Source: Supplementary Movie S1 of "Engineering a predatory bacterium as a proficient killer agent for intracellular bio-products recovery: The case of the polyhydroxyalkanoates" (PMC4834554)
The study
B. bacteriovorus is a small predator that invades the periplasm of other Gram-negative bacteria. The authors mix it with prey that store polyhydroxyalkanoate (PHA), a polyester kept as granules in the cytoplasm, and ask whether predation could be used to collect the polymer. They compare the wild-type predator HD100 with mutants in PHA-depolymerase genes.

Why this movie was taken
It records the co-culture at the onset of predation (time zero); a companion movie shows a later time. Predator: mutant Bd3709, with its medium-chain-length PHA depolymerase gene disrupted. Prey: Pseudomonas putida KT2440 that has accumulated PHA. One panel, apparently phase contrast (the paper's routine imaging used a 100X phase objective); no fluorescent marker, so grey levels are optical contrast only. The red printed clock runs from 00:00:00 to 00:00:09, read here as hours:minutes:seconds. No scale bar is given.

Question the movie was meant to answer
What do the prey cells, their contents and the surrounding medium look like at the start of the co-culture, and what, if anything, moves?

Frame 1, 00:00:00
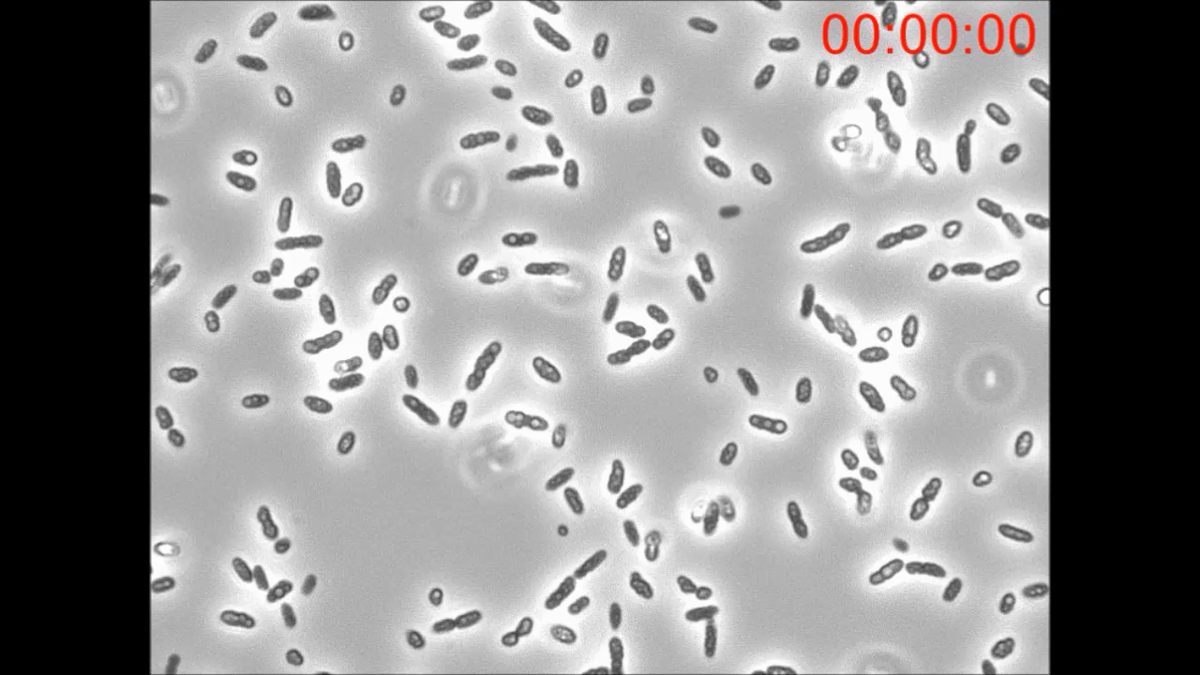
The prey, Pseudomonas putida KT2440, has stored surplus carbon as granules of medium-chain-length PHA, a polyester held in its cytoplasm. Bdellovibrio normally swims with its flagellum, attaches to a Gram-negative cell, enters the periplasm and reseals the entry site. The prey then usually rounds into a bdelloplast while the predator digests its cytoplasm, grows as a filament, divides and lyses the host. Wild-type HD100 can also degrade mcl-PHA. Disrupting the Bd3709 depolymerase should spare more of the polymer, so the experiment asks whether predation can open the cells and release their granules.

At time zero most prey are still intact: they are phase-dark, rod-shaped, single or in pairs that probably have just divided or are still dividing. Many contain one to several bright, refractile inclusions, as expected for PHA, and some have a knobbly outline, as if the granules fill much of their width. The medium between them is largely clear. A few pale cells may be damaged or tilted, and small ringed bodies could be end-on cells, rounded prey or free granules; so soon after mixing, bdelloplasts are unlikely. No predator can be identified. In the companion 24 h movie the free predators probably are the dark specks, much smaller than a prey rod, so swimmers in clear medium should be detectable, but one frame cannot reveal swimming.

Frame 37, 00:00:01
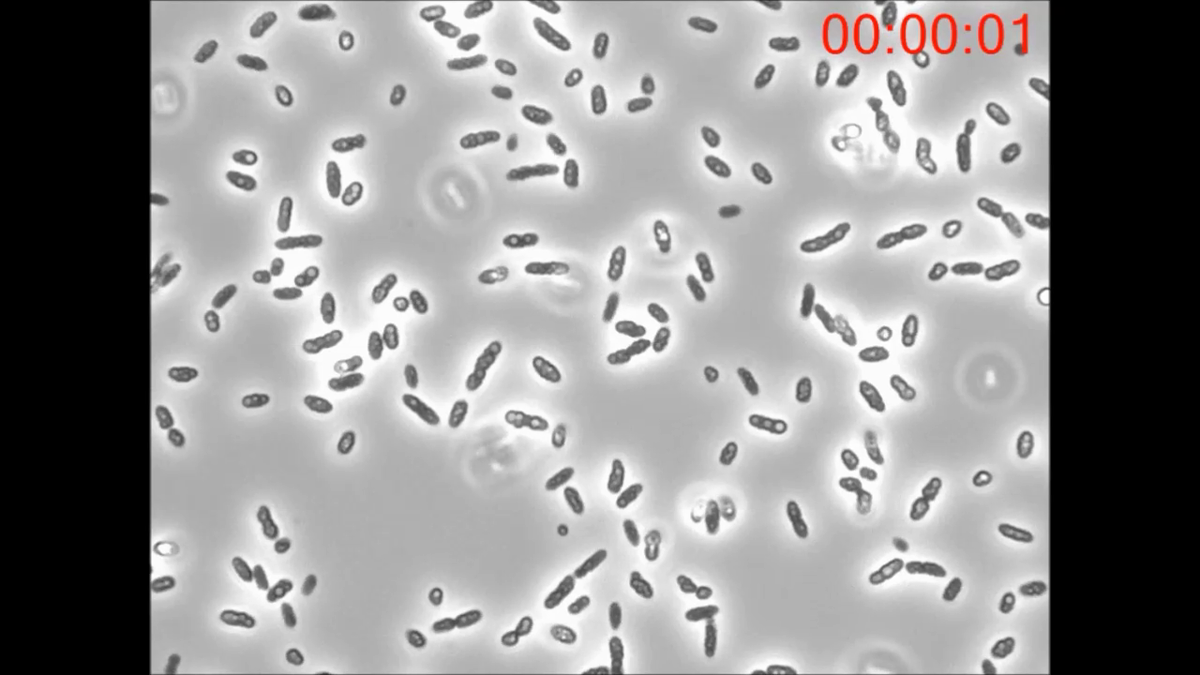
Most prey are still settled and intact, but one P. putida cell is moving or being moved: it glides about two and a half cell lengths in just over a second, turns its long axis by about 70 degrees, and ends beside a ringed body and another rod. Nearby prey barely shift, and Brownian motion alone would rarely carry a cell this far so steadily. The defocused cell above pivots by tens of degrees, but its center stays within a small fraction of a cell length. It is therefore probably anchored at one point, perhaps to the opposite glass, and cannot show whether the fluid is flowing.

What drives the traveler is open. Its own polar flagella could, but about two cell lengths per second, only a few micrometers for a cell of usual size, is well below the roughly 15 to 25 micrometers per second measured for swimming P. putida [PMC5711944]. For the second half of the path it also moves largely sideways to its long axis, which polar thrust would not readily produce. Slow flow carrying a loose cell past attached neighbors would explain both; a predator pushing it is another possibility, but none is resolved on this cell.

The moving cell keeps its rod shape and inclusions. No prey visibly rounds, lyses or releases granules, as expected for the onset of predation.

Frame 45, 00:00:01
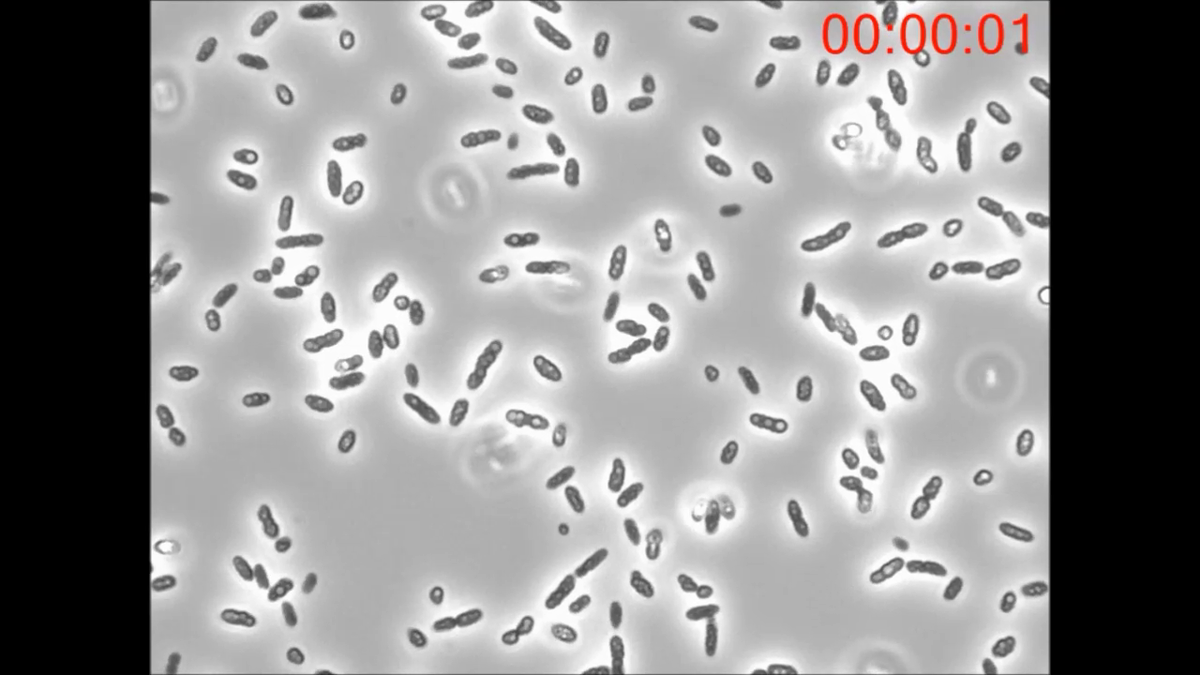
The traveling P. putida cell keeps moving and slips around the ringed body. It covers nearly half a cell length in about a quarter of a second, close to its earlier pace of about two lengths per second, while its heading bends by some tens of degrees and its long axis swings by roughly 20 degrees. A bacterium cannot coast in water, because drag stops it almost instantly once thrust ends, so whatever drives it is still acting, whether flagella, a pushing predator or fluid carrying it along. The bend beside the ringed body suggests that contact, or the fluid squeezed between the two, steers the cell; no attached Bdellovibrio is resolved.

The ringed body stays put as the cell passes, so it is probably stuck to the glass, whether it is an end-on cell, a rounded cell or a granule. The other prey hold their places, shapes and inclusions, with no visible lysis or polymer release.

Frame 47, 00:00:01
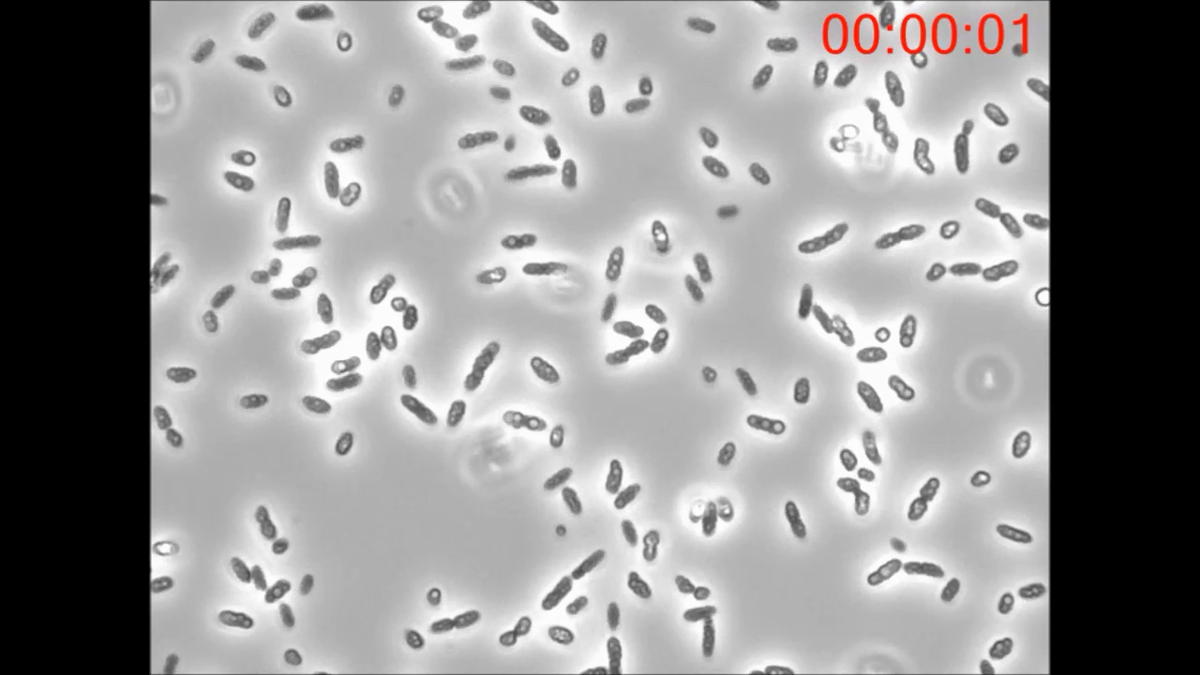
The traveling P. putida cell is still moving: in less than a tenth of a second it shifts by about a quarter of its length past the ringed body and swings its long axis, while the rods around it keep their spacing. So short a step could by itself be Brownian jostling, but it continues the displacement of the previous second and so more likely belongs to the same driven or carried movement. Flagella, slow flow and a pushing predator remain possible, and no Bdellovibrio is resolved on the cell.

The other prey remain intact rods. The whole field slides slightly together and softens, which is stage and focus drift rather than motility, so the duller inclusions do not indicate PHA breakdown. No prey rounds up, lyses or releases granules, as expected this early, before predators could have digested a host.

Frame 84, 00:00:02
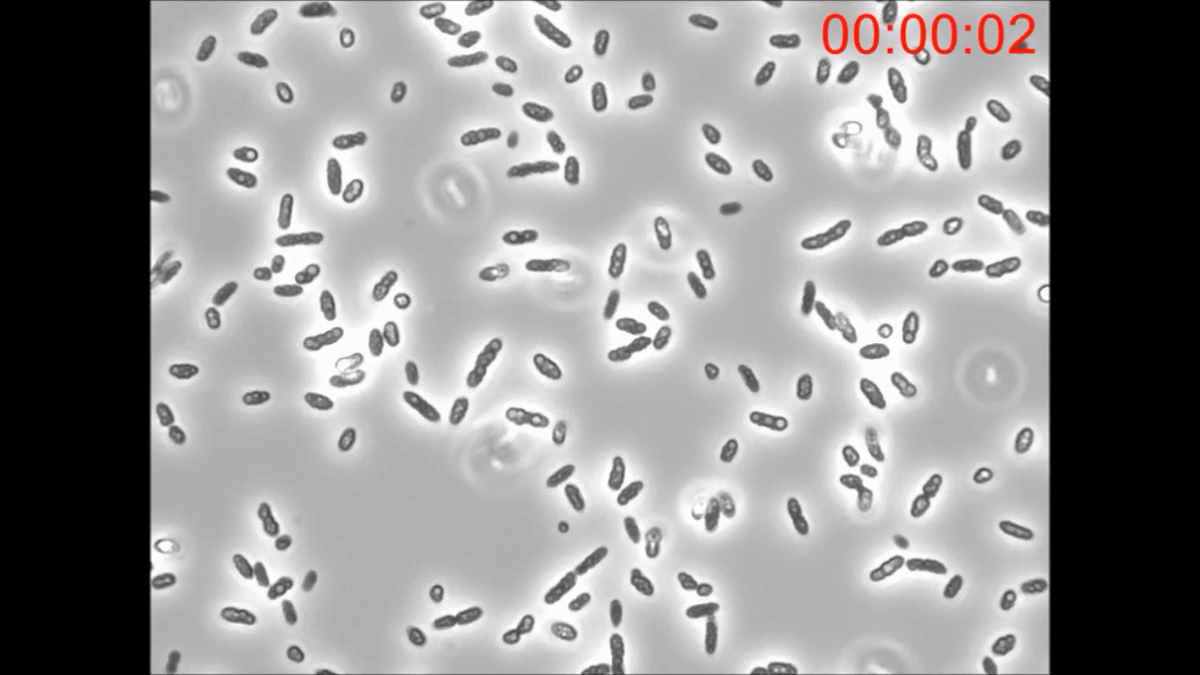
The traveling P. putida cell moves on without a stop and quickens, covering about three and a half cell lengths in a little over a second. It leaves the ringed body, turns pale as it leaves the focal plane of the settled layer, passes over two neighboring rods without displacing them, and now lies over the next pair. Each covered rod brightens only while the traveler is above it, which lets the cell be followed through the crossing.

So steady a displacement is not Brownian. P. putida can swim with its polar flagellar tuft, but about three lengths per second is still slow for it. Its general heading stays much the same although its body has turned, so slow flow carrying a freed cell also fits. A predator pushing it remains possible, but none is resolved.

The pallor is defocus, not lysis. The defocused cell nearby only pivots about a fixed center, so it is held in place and says little about flow. Inclusions in settled prey look crisp again as focus returns, confirming that their PHA was not being lost. No prey rounds up or releases granules.

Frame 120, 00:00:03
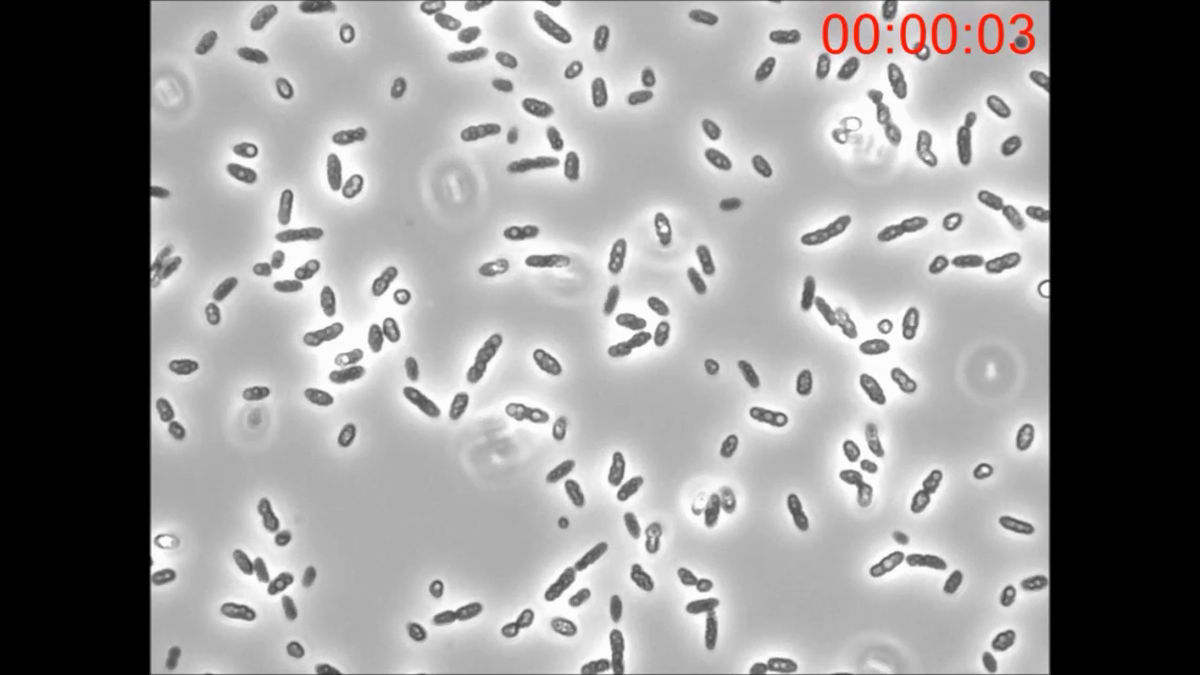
The travelling P. putida cell is still on the move and covers more than four cell lengths in just over a second. It leaves the neighbouring pair, crosses over the next rod and ends as a dim, ringed blur beside a rod with two inclusions. The pair looks normal again once the traveller leaves, and the rod it crosses pales only while covered, so neither prey was damaged or pushed aside.

Its increasing blur and compact outline suggest that the cell is moving away from the settled layer, perhaps tilted toward end-on. It also moves faster here, more than three lengths per second, than it did beside the glass. A swimmer escaping drag at the wall would speed up, and so would a cell carried by slow flow, which is faster away from a surface. The defocused cell nearby pivots but is held in place, so it cannot separate these. A Bdellovibrio pushing the traveller cannot be excluded, but none is resolved.

The other prey keep their places, shapes and inclusions, apart from slight whole-field drift, with no rounding, lysis or granule release.

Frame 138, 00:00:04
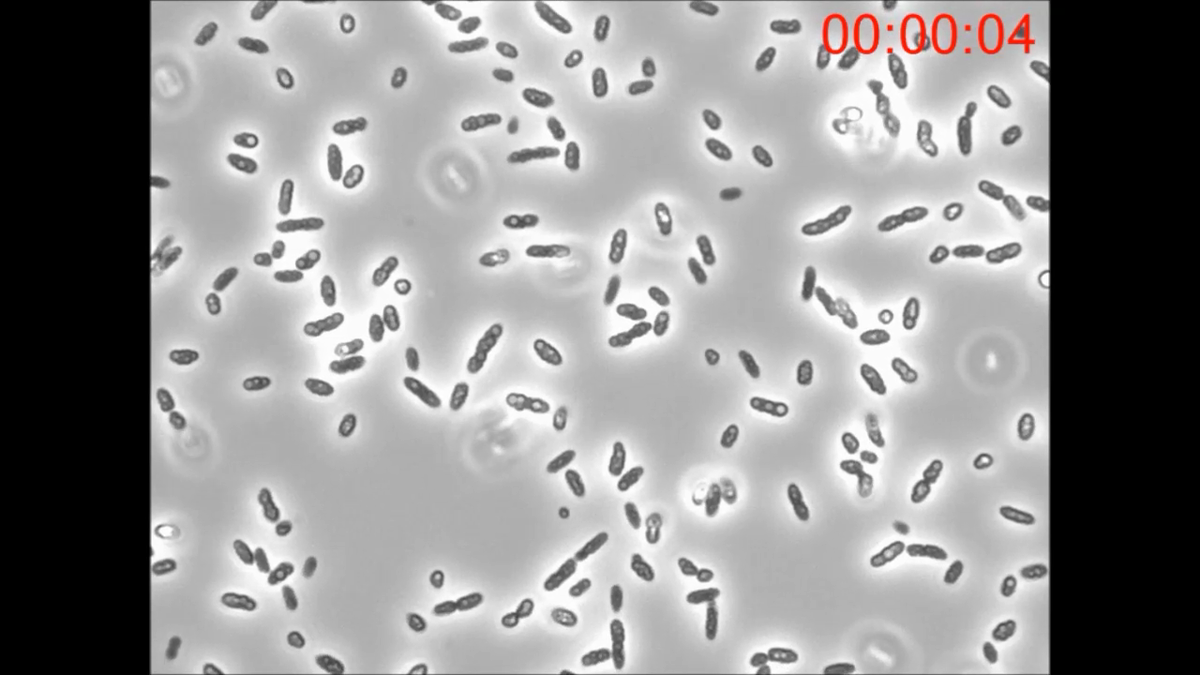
The travelling P. putida cell keeps going and moves further from the layer of settled prey. It leaves the rod with two inclusions and crosses open medium on a nearly straight path, almost three cell lengths in about 0.6 seconds, ending close to the pair of rods beyond. Its compact dark blur gives way to a wider, paler ring like those around the other defocused cells, so it is probably changing depth; this is defocus, not lysis or PHA loss.

At nearly five lengths per second this is its fastest stretch. The steady heading fits flagellar propulsion with less drag from the glass, but a freed cell rising into faster-moving fluid would do the same. The nearby defocused cell turns its long axis by some tens of degrees around a fixed center. A cell truly afloat should also wander, so it is probably held at a surface and does not report flow. An attached Bdellovibrio could not be resolved on the traveller in such a blur.

The settled prey shift together by stage drift and stay intact, with inclusions retained.

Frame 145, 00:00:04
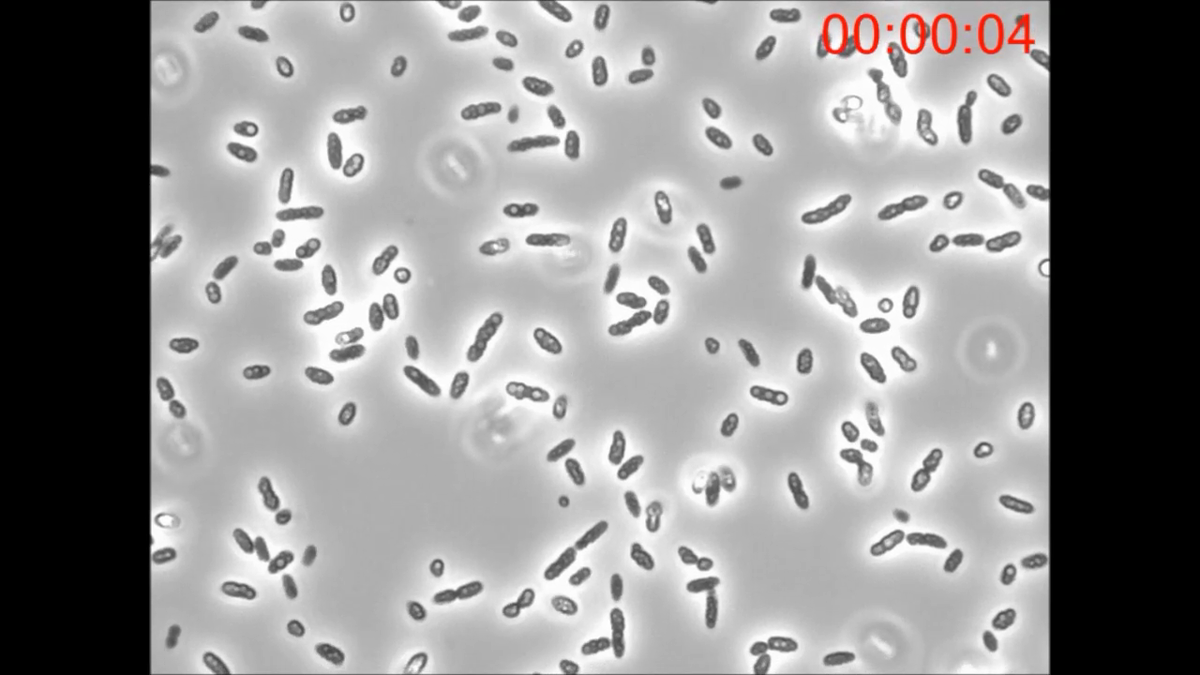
The travelling P. putida cell slows but does not stop. It moves about half a cell length in a quarter of a second, roughly two lengths per second, and slides past the end of the rod it had just reached. Its pale ring broadens, so it is probably still changing depth, and some of its motion may lie along the viewing axis. A dip in flagellar thrust would slow it, and so would entering slower fluid or nearing an unseen opposite surface; a pushing predator cannot be excluded.

The defocused cell nearby keeps its place relative to the settled prey, as a cell held at a surface would. It and the settled prey shift across the field by the same amount, which is stage drift. The settled prey remain intact with their PHA inclusions retained, and no rounding, lysis or granule release is visible.

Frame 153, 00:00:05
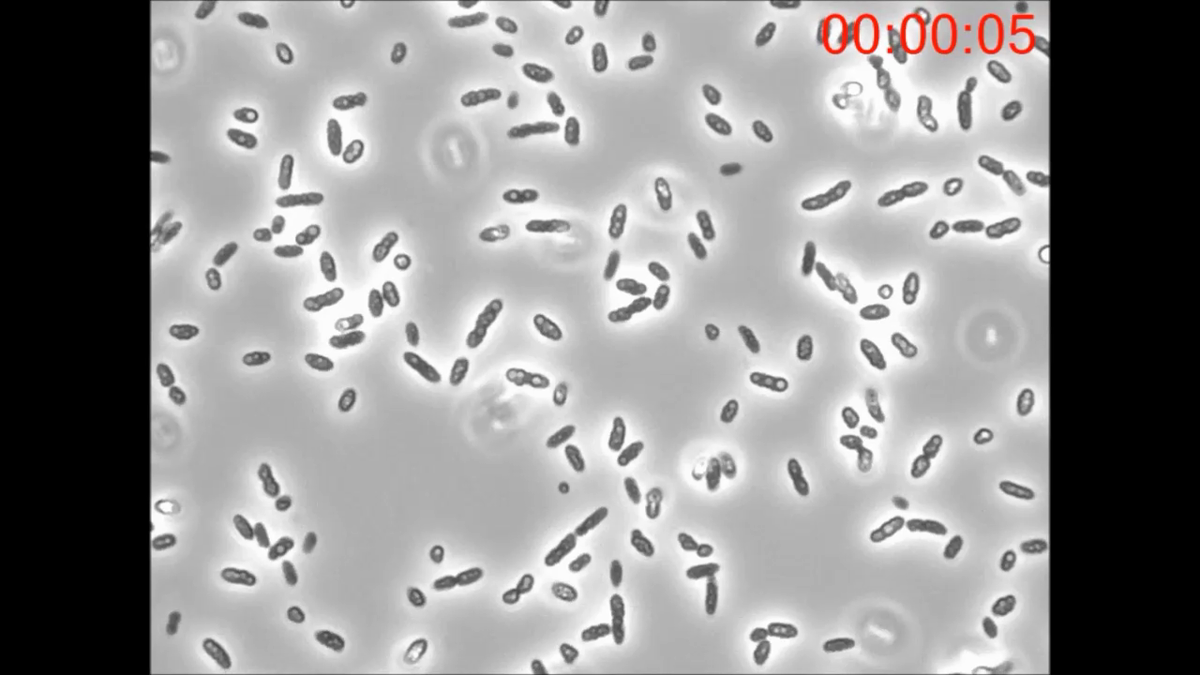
The travelling P. putida cell is still moving and is now leaving the field. It shifts by most of a cell length in about a quarter of a second, near three lengths per second, so that its pale, out-of-focus ring is cut by the edge of the view while the pair of rods it passed stays put. The slowing of the last interval was therefore brief. Its heading is nearly unchanged, so the same drive, whether flagella, slow flow or a pushing predator, probably still acts.

The other defocused cell turns its long axis by about 20 degrees while its center stays fixed relative to the settled prey. Brownian rotation can do this within a fraction of a second, and the lack of any wandering means that the cell is pivoting on an attachment, not floating freely.

The settled prey share only the stage drift. They keep their rod shapes and PHA inclusions, with no rounding, lysis or granule release, as expected so soon after mixing. No predator is resolved, so the frames cannot show whether attachment has begun.

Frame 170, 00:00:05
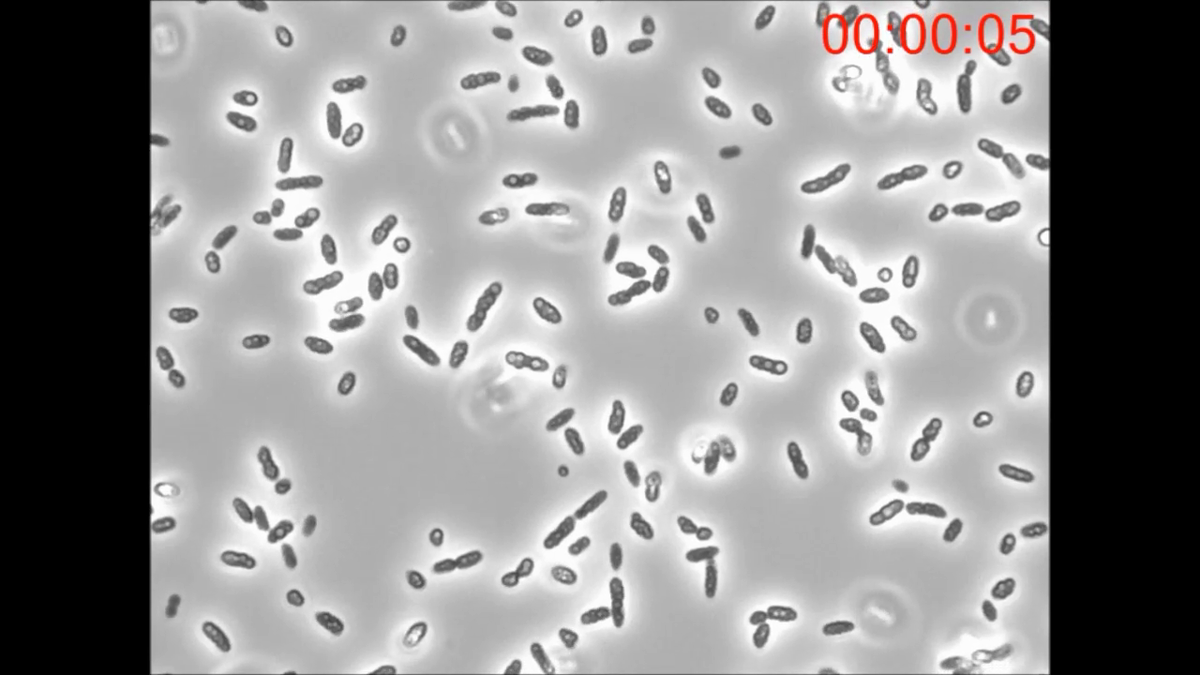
The travelling P. putida cell moves out of the field early in this interval. Its dim, defocused ring slides past the edge and does not return; this is departure from view, not lysis. It never came to rest while visible, and nothing in its path settles whether flagella, slow flow or a pushing predator moved it.

No other cell makes a comparable journey. The pale blur beside a settled pair of rods elsewhere in the field keeps its place; it was already there at time zero and is a separate out-of-focus cell or small group. The defocused cell that pivots also keeps its center fixed.

The settled prey slide together by a little over half a cell length, from stage drift. This brings a bright, pale clump further into view, so those cells did not newly lyse here. Settled prey keep their shapes and PHA inclusions, and no predator attachment or granule release can be resolved.

